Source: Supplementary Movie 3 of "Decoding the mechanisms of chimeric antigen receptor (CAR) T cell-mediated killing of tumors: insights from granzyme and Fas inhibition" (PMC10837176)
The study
The authors put human CD19-specific CAR T cells (4-1BB endodomain, from healthy donors) together with tumor cell lines and ask which cytotoxic pathways matter, using overexpression of the granzyme B inhibitor PI9, granzyme inhibitors and Fas ligand blocking.

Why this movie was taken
It is a single-cell example from the nanowell time-lapse assay (TIMING), with one effector and one target in one well. The target is SkOV3-CD19, a human ovarian cancer line made to express CD19, without PI9 overexpression; the text describes no inhibitor for this set. Brightfield (grey) is overlaid with fluorescence. By the on-screen legend, red is the CAR T cell, green the tumor cell and purple the death marker (Annexin V Alexa Fluor 647). The cells carry PKH dyes; the methods give the opposite dye colors, so the legend is followed here. The clock (HH:MM) runs from 00:00 to 07:12; 73 time points are stated, so about 6 min apart. Scale bar 25 µm.

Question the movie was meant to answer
How do the CAR T cell and the tumor cell behave towards each other over time, and does the death marker signal change in either cell, and when?

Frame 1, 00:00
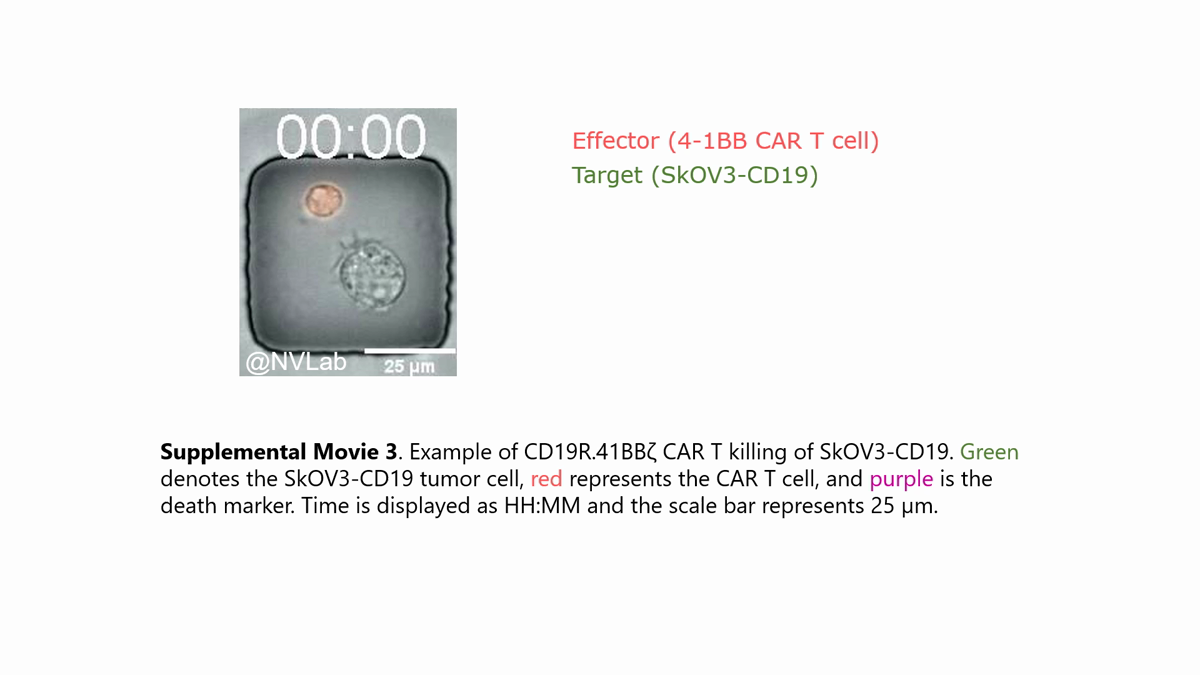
A CAR T cell and a single ovarian tumor cell share a nanowell, so any encounter or death can be followed in one known pair. The T cell's receptor binds CD19 directly, without peptide-MHC, and signals through its CD3ζ and 4-1BB domains. In other work, such binding builds a synapse where actin and adhesion molecules hold the target while lytic granules move to the contact. Perforin then lets granzymes into the target, where granzyme B activates caspases; Fas ligand offers a second route. This target does not overexpress PI9, so its granzyme B pathway should not be blocked by added inhibitor. Annexin V reports death by binding phosphatidylserine once it is exposed, or reachable through a ruptured membrane.

The pair has not yet engaged. The dye-labelled T cell is compact and round, about 10 µm across, with no obvious leading edge or uropod, so it is not visibly polarized for crawling. The tumor cell, nearly twice as wide, is rounded and granular, probably not yet spread on the well floor; its own dye is barely detectable. Fine protrusions extend from its margin, mainly on the side toward the T cell, but a gap of roughly 10 µm remains between the cell bodies. Neither cell shows Annexin V signal, so both start without detectable death.

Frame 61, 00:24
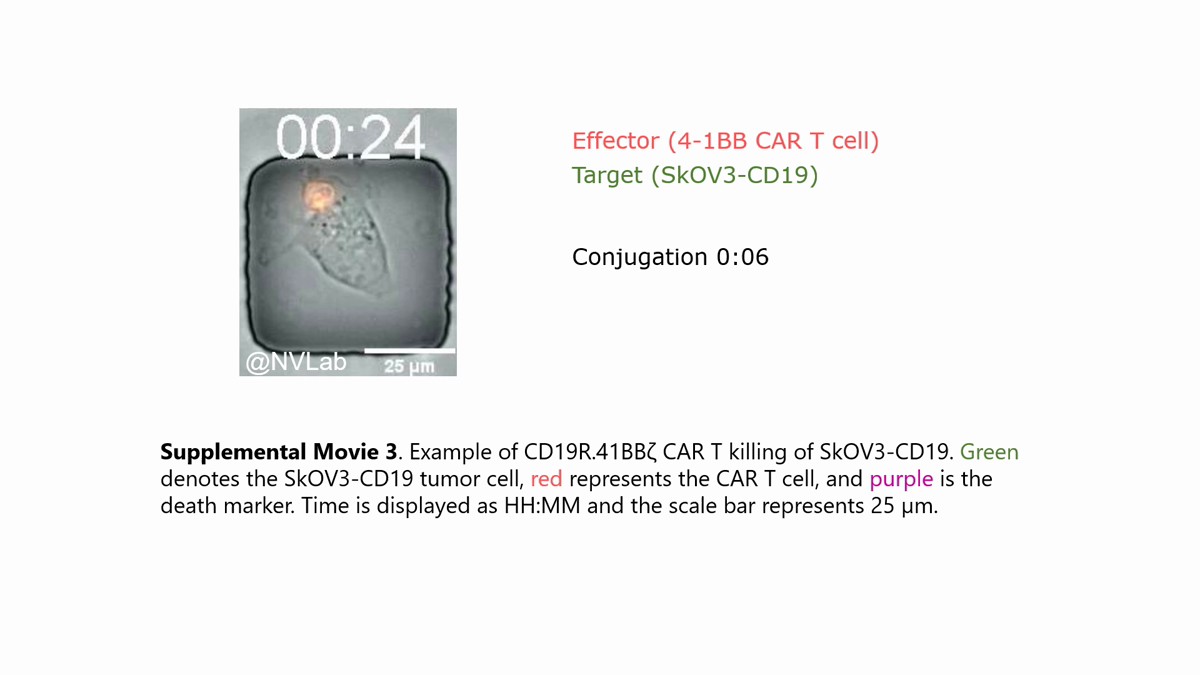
The CAR T cell has formed a stable conjugate with the tumor cell, so CAR–CD19 engagement is now possible. Contact is visible by 00:06, matching the authors' label, after both cells shift a few micrometres toward each other. The tumor cell's protrusions may have helped close the gap, so this need not be directed T-cell migration. The pair is still joined at 00:24, when the T cell sits against or partly over the tumor cell's end. Receptor signaling, actin remodeling and granule movement to a synapse probably begin here, but none is labelled.

The tumor cell, meanwhile, changes from round to angular by 00:12, then flattens into an elongated cell with a tapered end away from the T cell and a thin sheet extending sideways. This is probably integrin- and actin-driven attachment to the well floor, supporting the earlier idea that it had not yet spread. It looks like a living, adhering cell rather than an apoptotic one, and neither cell shows Annexin V signal, so contact has not yet produced detectable death.

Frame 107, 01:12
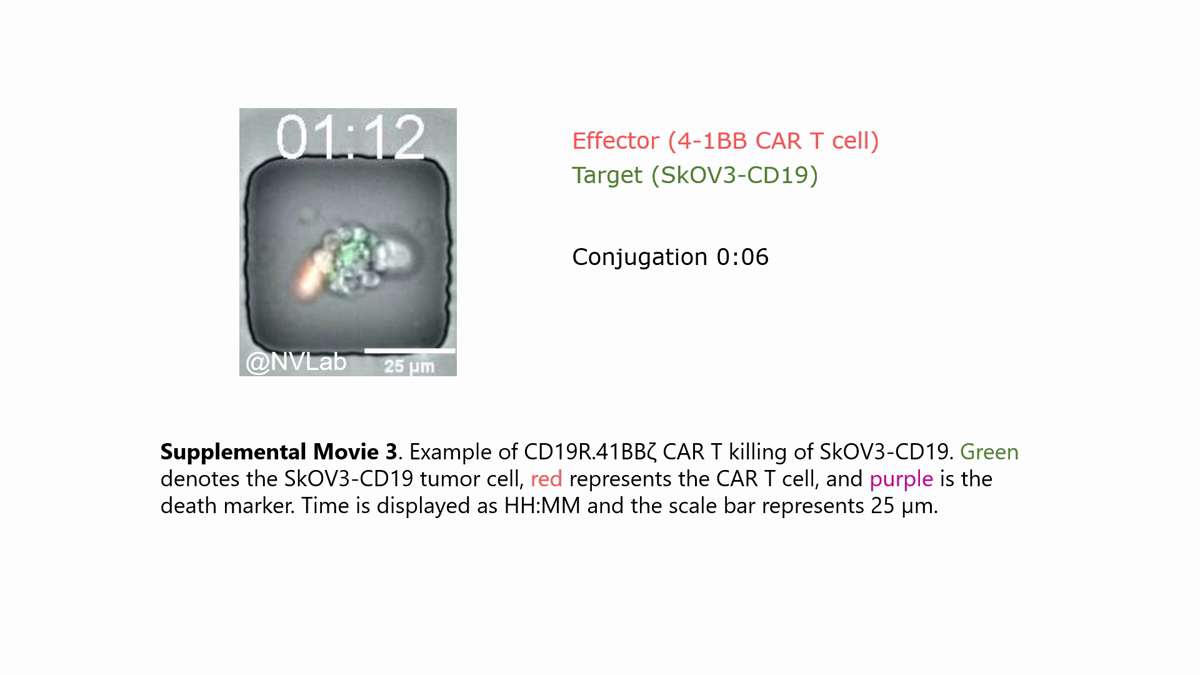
The tumor cell abruptly enters what looks like apoptosis, while the CAR T cell stays attached. It first keeps spreading, and by 00:36–00:42 its thin sheet reaches out to the well wall with the T cell still on it. By 00:48 the sheet is withdrawn and the outline drawn in, the first sign that its grip on the floor is failing. By 00:54, about 48 minutes after first contact, it has rounded up and covered itself in blebs. Such a switch fits caspase-3 cleaving ROCK1, which drives actomyosin contraction and forces membrane off the cortex. Perforin–granzyme delivery is a likely trigger: when NK cells attack adherent tumor cells, granule killing follows one sustained contact and is switch-like, whereas Fas ligand killing builds slowly over brief contacts [PMC5216932]. The movie itself cannot separate them. The target's dye brightens slightly as the cell retracts and strongly after it rounds, probably because its membranes are compacted.

At 01:12 a large, clear bleb bulges from the side away from the T cell, suggesting local swelling where the cortex has failed. Neither cell shows clear Annexin V signal, so the shape change precedes detectable phosphatidylserine exposure. The T cell has elongated to about 15 µm, its far end extending away from the target, perhaps regaining motility before detaching.

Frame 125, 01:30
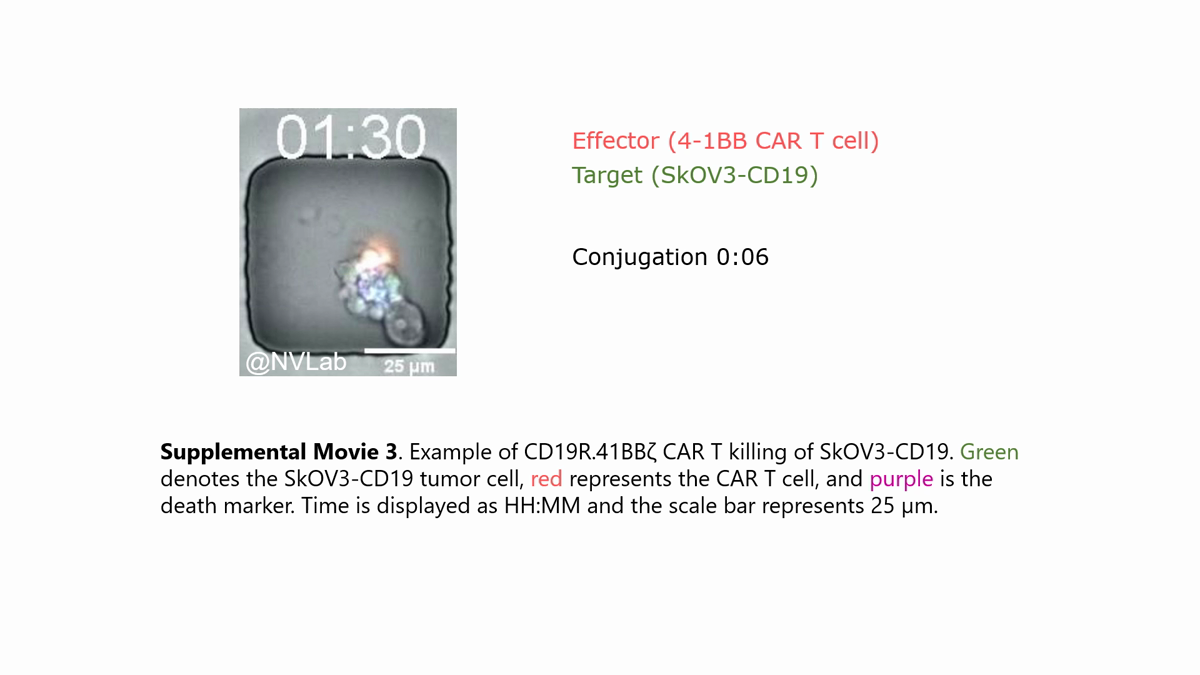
The dying tumor cell now becomes Annexin V-positive, so its membrane has lost phosphatidylserine asymmetry, become leaky, or both. A trace appears by 01:24 and a clear signal by 01:30, about 36 minutes after blebbing began and 84 after first contact. Caspase-3 could cause the exposure by activating the scramblase Xkr8 and inactivating flippases. The signal is strongest in the blebbed core, where stacked membranes may concentrate it, although Annexin V entering through ruptures could look similar.

The large bleb has enlarged into a smooth, nearly transparent sac with a small body inside and no clear Annexin V or dye signal. It is probably filling with fluid as osmotic control fails, but this does not prove rupture.

The CAR T cell changes from elongated to tapered to compact and shifts around the target, so it has regained motility without detaching. The target also turns, so crawling and mutual rotation cannot be separated. No Annexin V signal is clearly attributable to the T cell.

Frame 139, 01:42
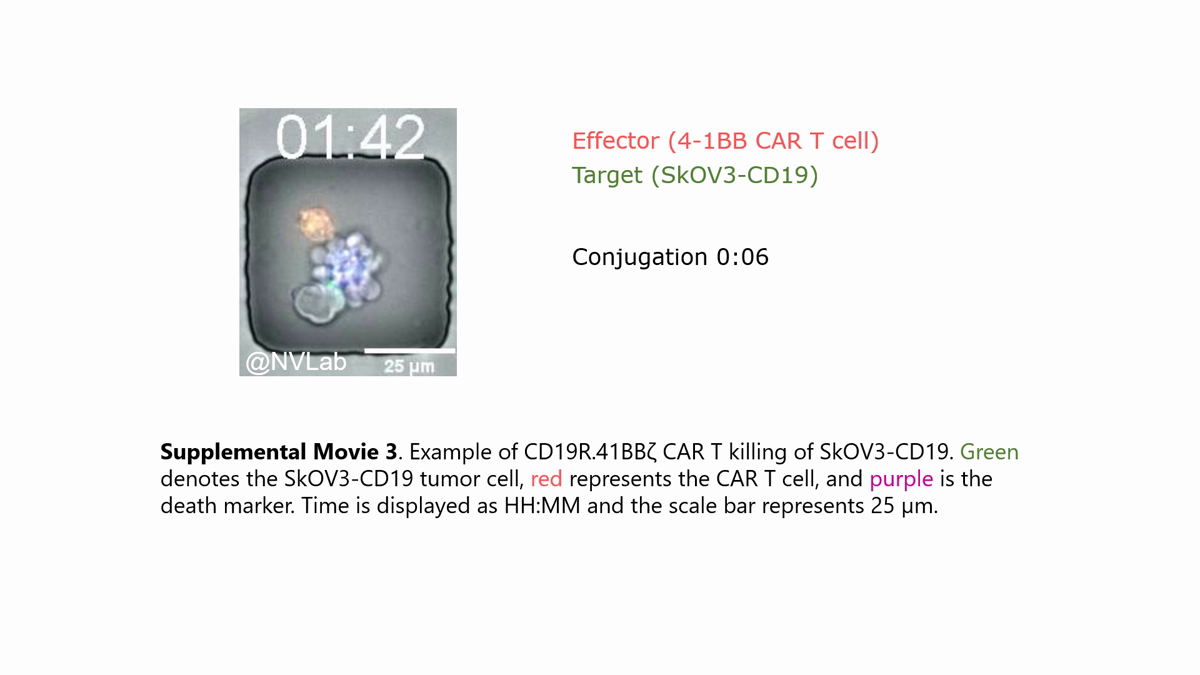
The CAR T cell gives up its broad contact with the dying tumor cell, probably ending its synapse. By 01:36, about 90 minutes after first contact and 42 after blebbing began, a narrow gap separates the cell bodies. At 01:42 it lies against or just beside the outermost blebs, so a thin tether or renewed touch is possible. It shifts to one side while the target's sac swings the opposite way, which supports crawling over the pair simply turning together. In other work, caspase activity in the target helps killer T cells let go, freeing them for another target. The T cell remains compact and Annexin V-negative, with no sign of dying.

Annexin V signal now extends more evenly through the tumor cell's core, so exposed or accessible phosphatidylserine is probably spreading. Blebs persist, and the sac becomes lobed, with faint tumor membrane dye near its base but little Annexin V. The sac has not visibly collapsed.

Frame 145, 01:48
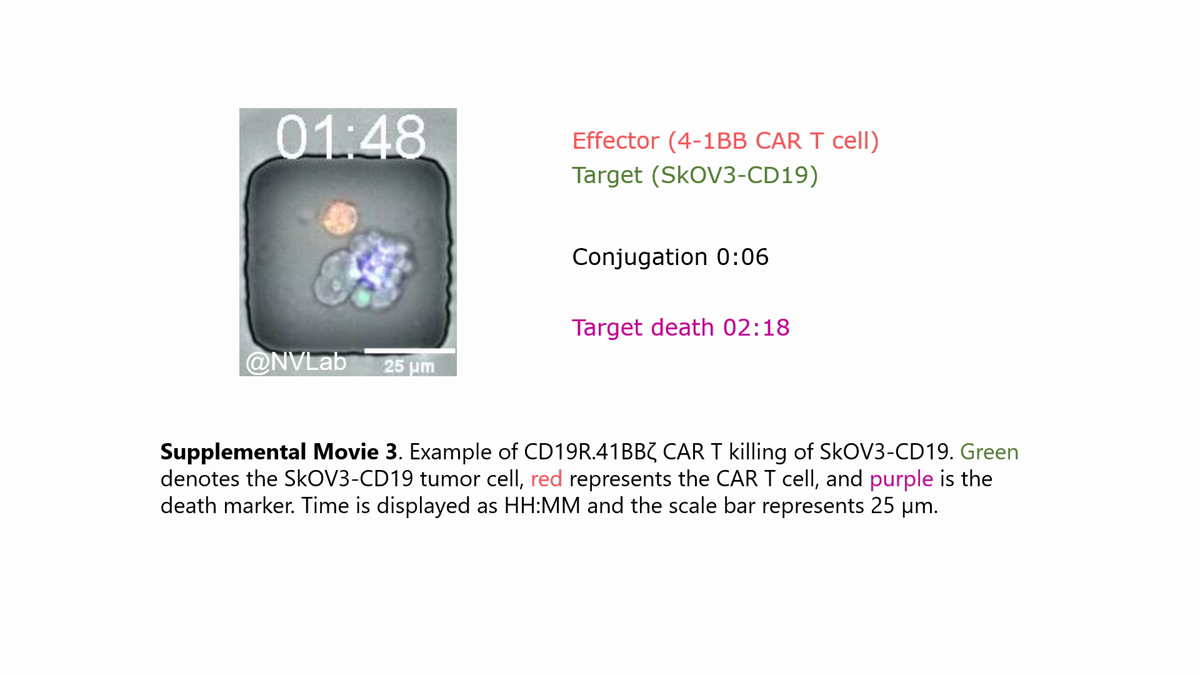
The dying tumor cell is breaking up into distinct compartments. Its membrane dye, spread faintly near the base of the sac at 01:42, is now concentrated in a body about 4 µm across within a separate bulge. Dyed internal membranes have probably been packed into a future apoptotic body, although rotation may have brought an existing one into view. The sac has become two-lobed and remains pale and uncollapsed, while Annexin V signal is stronger in the core, so phosphatidylserine is increasingly exposed or accessible there.

The CAR T cell has rounded up and remains Annexin V-negative, with at most a narrow contact with the outer blebs. Both cells shift several micrometres the same way, so a tether or fluid movement is possible, and the earlier case for independent crawling is weaker.

The authors' death label reads 02:18 but appears now, at 01:48. Annexin V was already visible by 01:30, so 02:18 may reflect a stricter threshold or a timing mismatch, not the onset of death.

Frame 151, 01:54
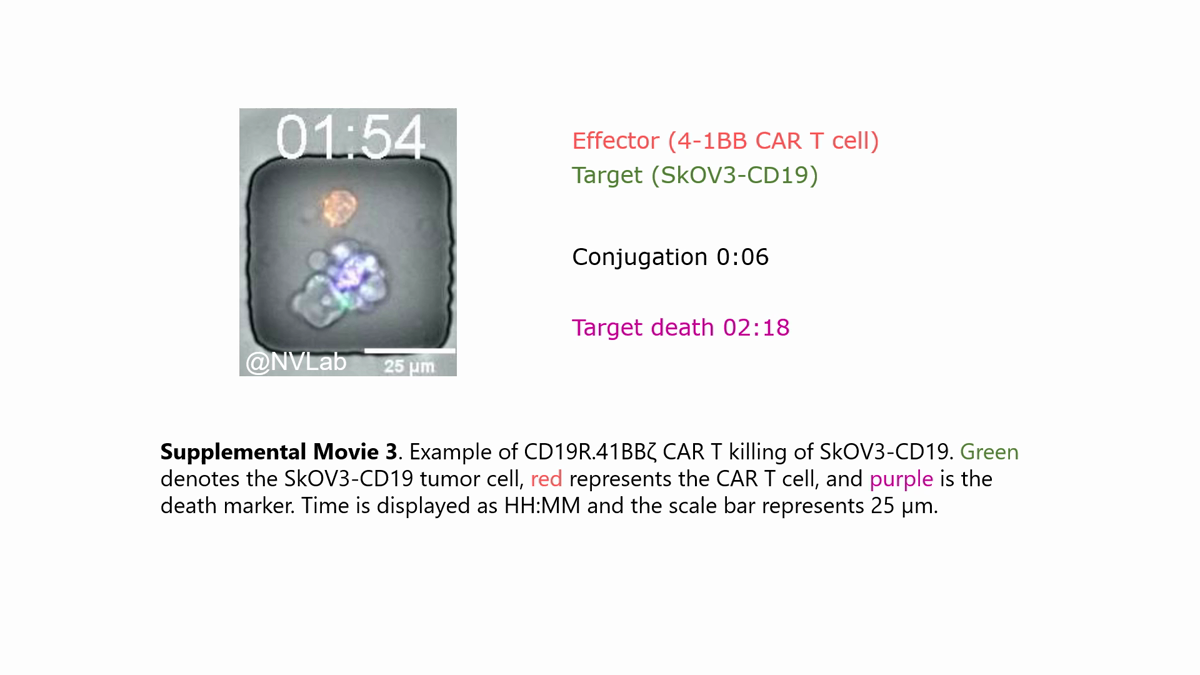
The dying tumor cell's surface is being remodelled into fewer, larger bulges. The fine blebs around its core have largely given way to coarse rounded ones, probably because small blebs swell or merge as the cortex stops retracting them. A pale, smooth vesicle about 5 µm across now sits almost free beside the core, with little Annexin V or tumor dye. It may be an apoptotic body separating, although a thin stalk cannot be excluded. The sac has gained another lobe but has not collapsed, and Annexin V still marks mainly the core.

Tumor membrane dye is now dimmer and irregular where the sac meets the core, so the compact dyed body at 01:48 was not clearly a stable future apoptotic body; it may have rotated, defocused or dispersed.

The CAR T cell is now separated from the outer blebs by about 4 µm. It moves slightly away while the target shifts mainly sideways, making a tight tether less likely. Its ruffled edge, without clear Annexin V signal, suggests renewed actin activity rather than death.

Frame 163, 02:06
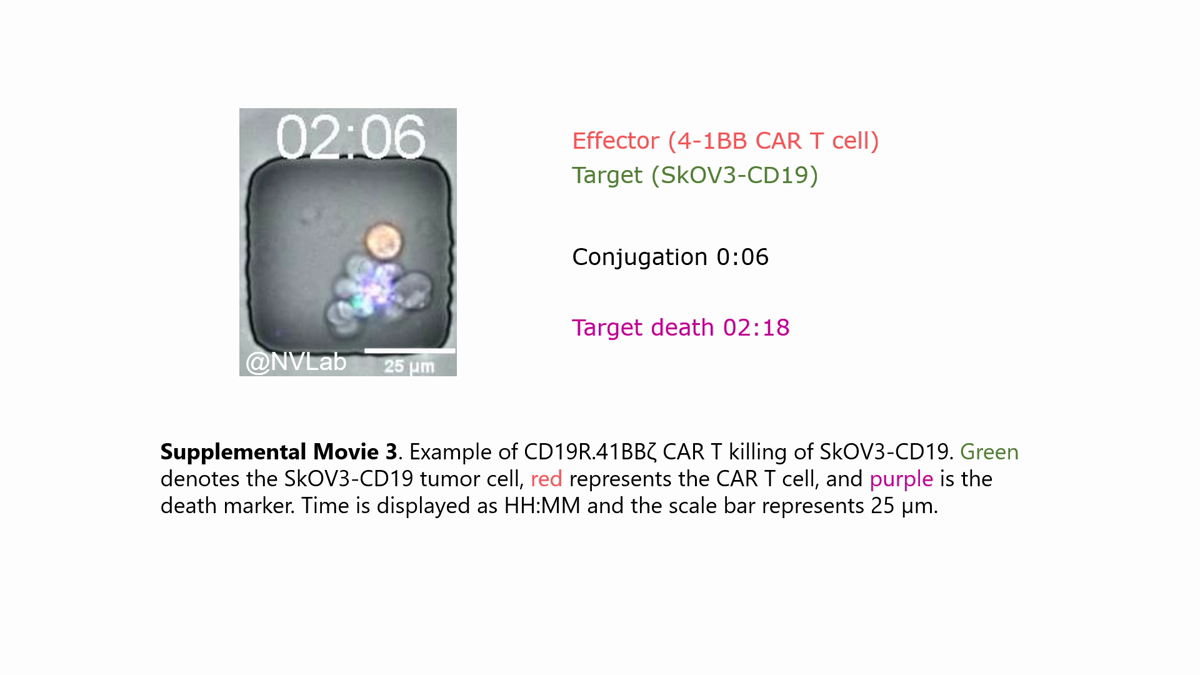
The CAR T cell's separation proves temporary, and it ends up against the dying tumor cell again. At 02:00 it extends ragged, finger-like protrusions away from the target, while one of the target's blebs reaches its opposite side. By 02:06 it has moved about 16 µm and become smooth, round and brighter in its dye, touching or nearly touching blebs close to the target's core. CD19 on those blebs could still bind the CAR, but a new synapse cannot be inferred. Crawling can cover this distance in 6 minutes; however, the target moves about 8 µm the same way, so tethering or fluid drag may contribute. The rounding probably reflects lost polarity and withdrawn protrusions. Early stress is possible, but no Annexin V signal is clearly attributable to the T cell.

The tumor cell now forms a rosette of swollen, pale lobes around an Annexin V-positive core. Its lobes and dyed patch change position, suggesting rotation as well as swelling, so the nearly free vesicle at 01:54 cannot be counted as a released apoptotic body.

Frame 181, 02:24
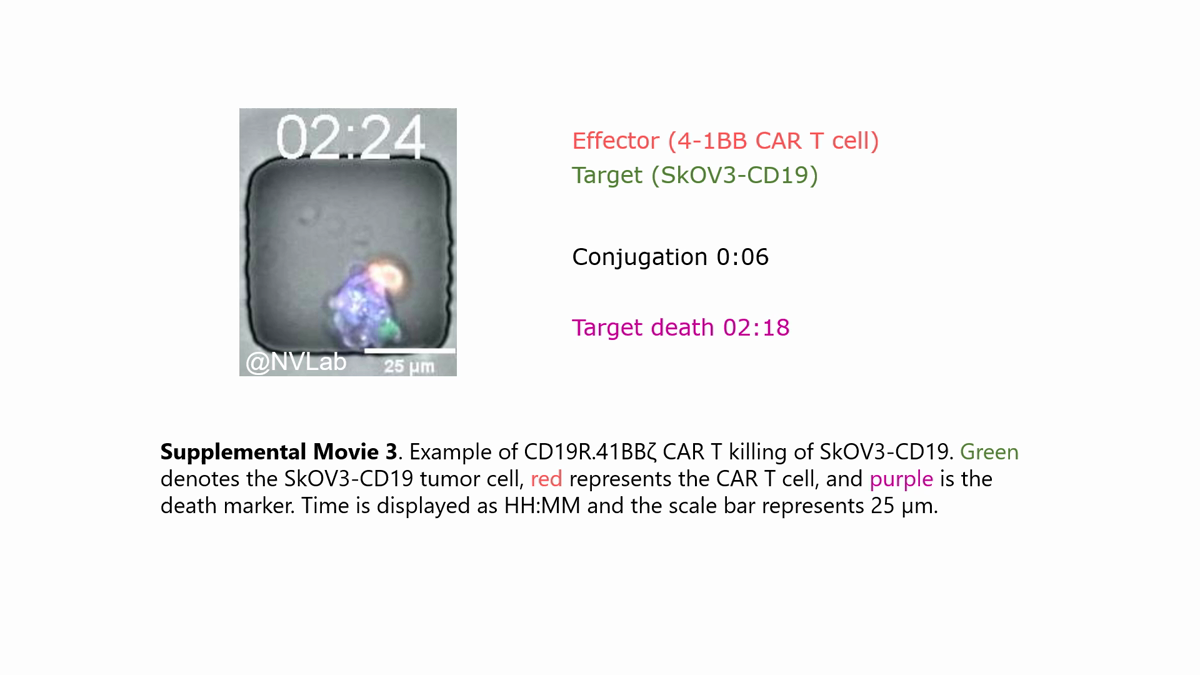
The dying tumor cell passes abruptly from a lobed rosette to a single compact body, marking a new stage of its death. At 02:12 the pale lobes still ring the core, but by 02:18 most have vanished, leaving a few small bulges. By 02:24 a granular body about 20 µm across remains, down from a rosette nearly 30 µm wide. The marked area and total Annexin V signal roughly double over these 12 minutes, until the marker covers almost the whole body. Membrane rupture could do this by emptying the lobes and exposing inner-leaflet phosphatidylserine (secondary necrosis). The lobes could equally have been drawn back into the body as it swelled: the body is larger than the earlier core, and no shed lobes are seen apart from one pale vesicle at its margin. No leakage dye separates these. Tumor dye stays in one compact side bulge, so that compartment survives the change.

This jump coincides with the authors' 02:18 death label, so a stricter signal threshold now seems likelier than the timing mismatch suggested at 01:48.

The CAR T cell overlaps the target at 02:12, then shifts across to its other flank and stays attached. Crawling, perhaps with target rotation, could explain this, but it does not show a new synapse. Overlapping signals hide any Annexin V on the T cell at 02:12–02:18; at 02:24 none is clearly its own.

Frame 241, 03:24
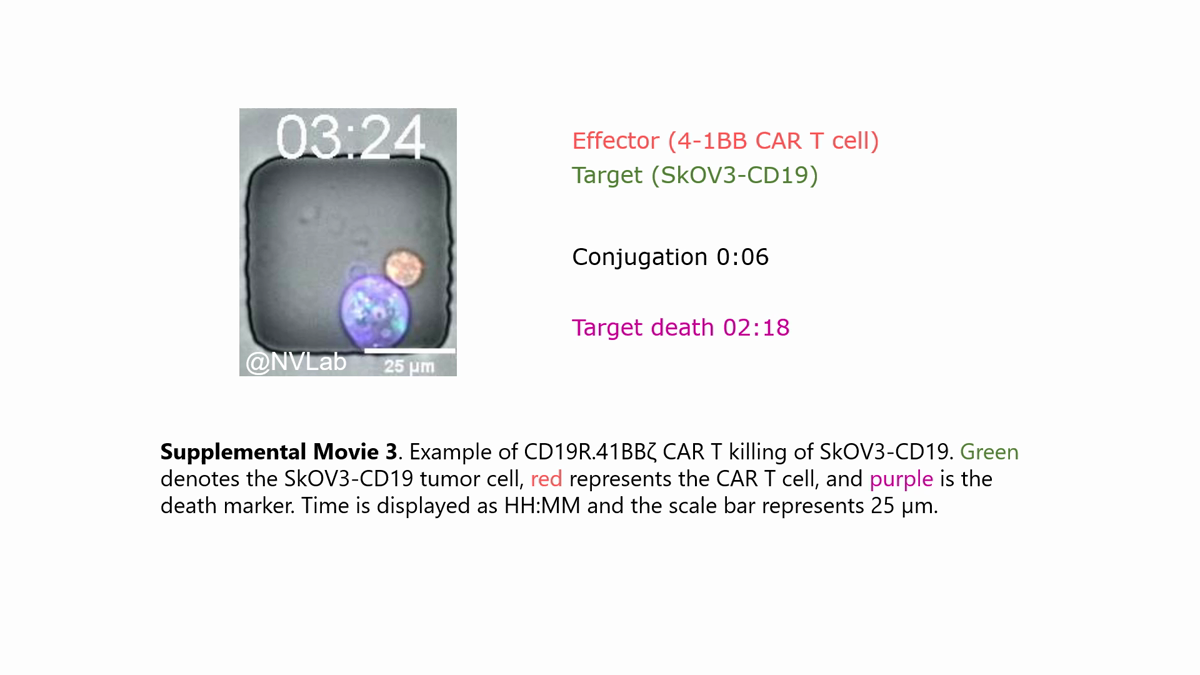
The dead tumor cell fills out into a smooth balloon, probably because ions and water enter while its actomyosin cortex can no longer hold the surface in folds. Its lumpy outline rounds between 02:30 and 02:54, then stays nearly spherical, about 20 µm across. Annexin V nearly doubles again from 02:24 to 03:24 and now outlines a continuous rim, so phosphatidylserine is becoming accessible around most of the membrane, while tumor dye breaks into scattered internal patches. Ballooning suggests the membrane still retains large molecules, so small pores fit better than gross rupture, although a leaky ghost might also round up. In other cells, caspase-3-cleaved gasdermin E turns blebbing apoptosis into ballooning secondary necrosis [PMC5216131], but nothing here reports it. One pale vesicle persists beside the corpse.

The CAR T cell stays alive by shape and marker. It is compact at 02:36–02:42, flattens along the corpse with a ragged edge at 02:48, rounds at 02:54, elongates along the corpse again at 03:00, then rounds to about 10 µm without clear Annexin V signal. It separates narrowly at 03:12 and is touching or nearly touching again at 03:24, so it lingers near the corpse without evidence of a renewed synapse.

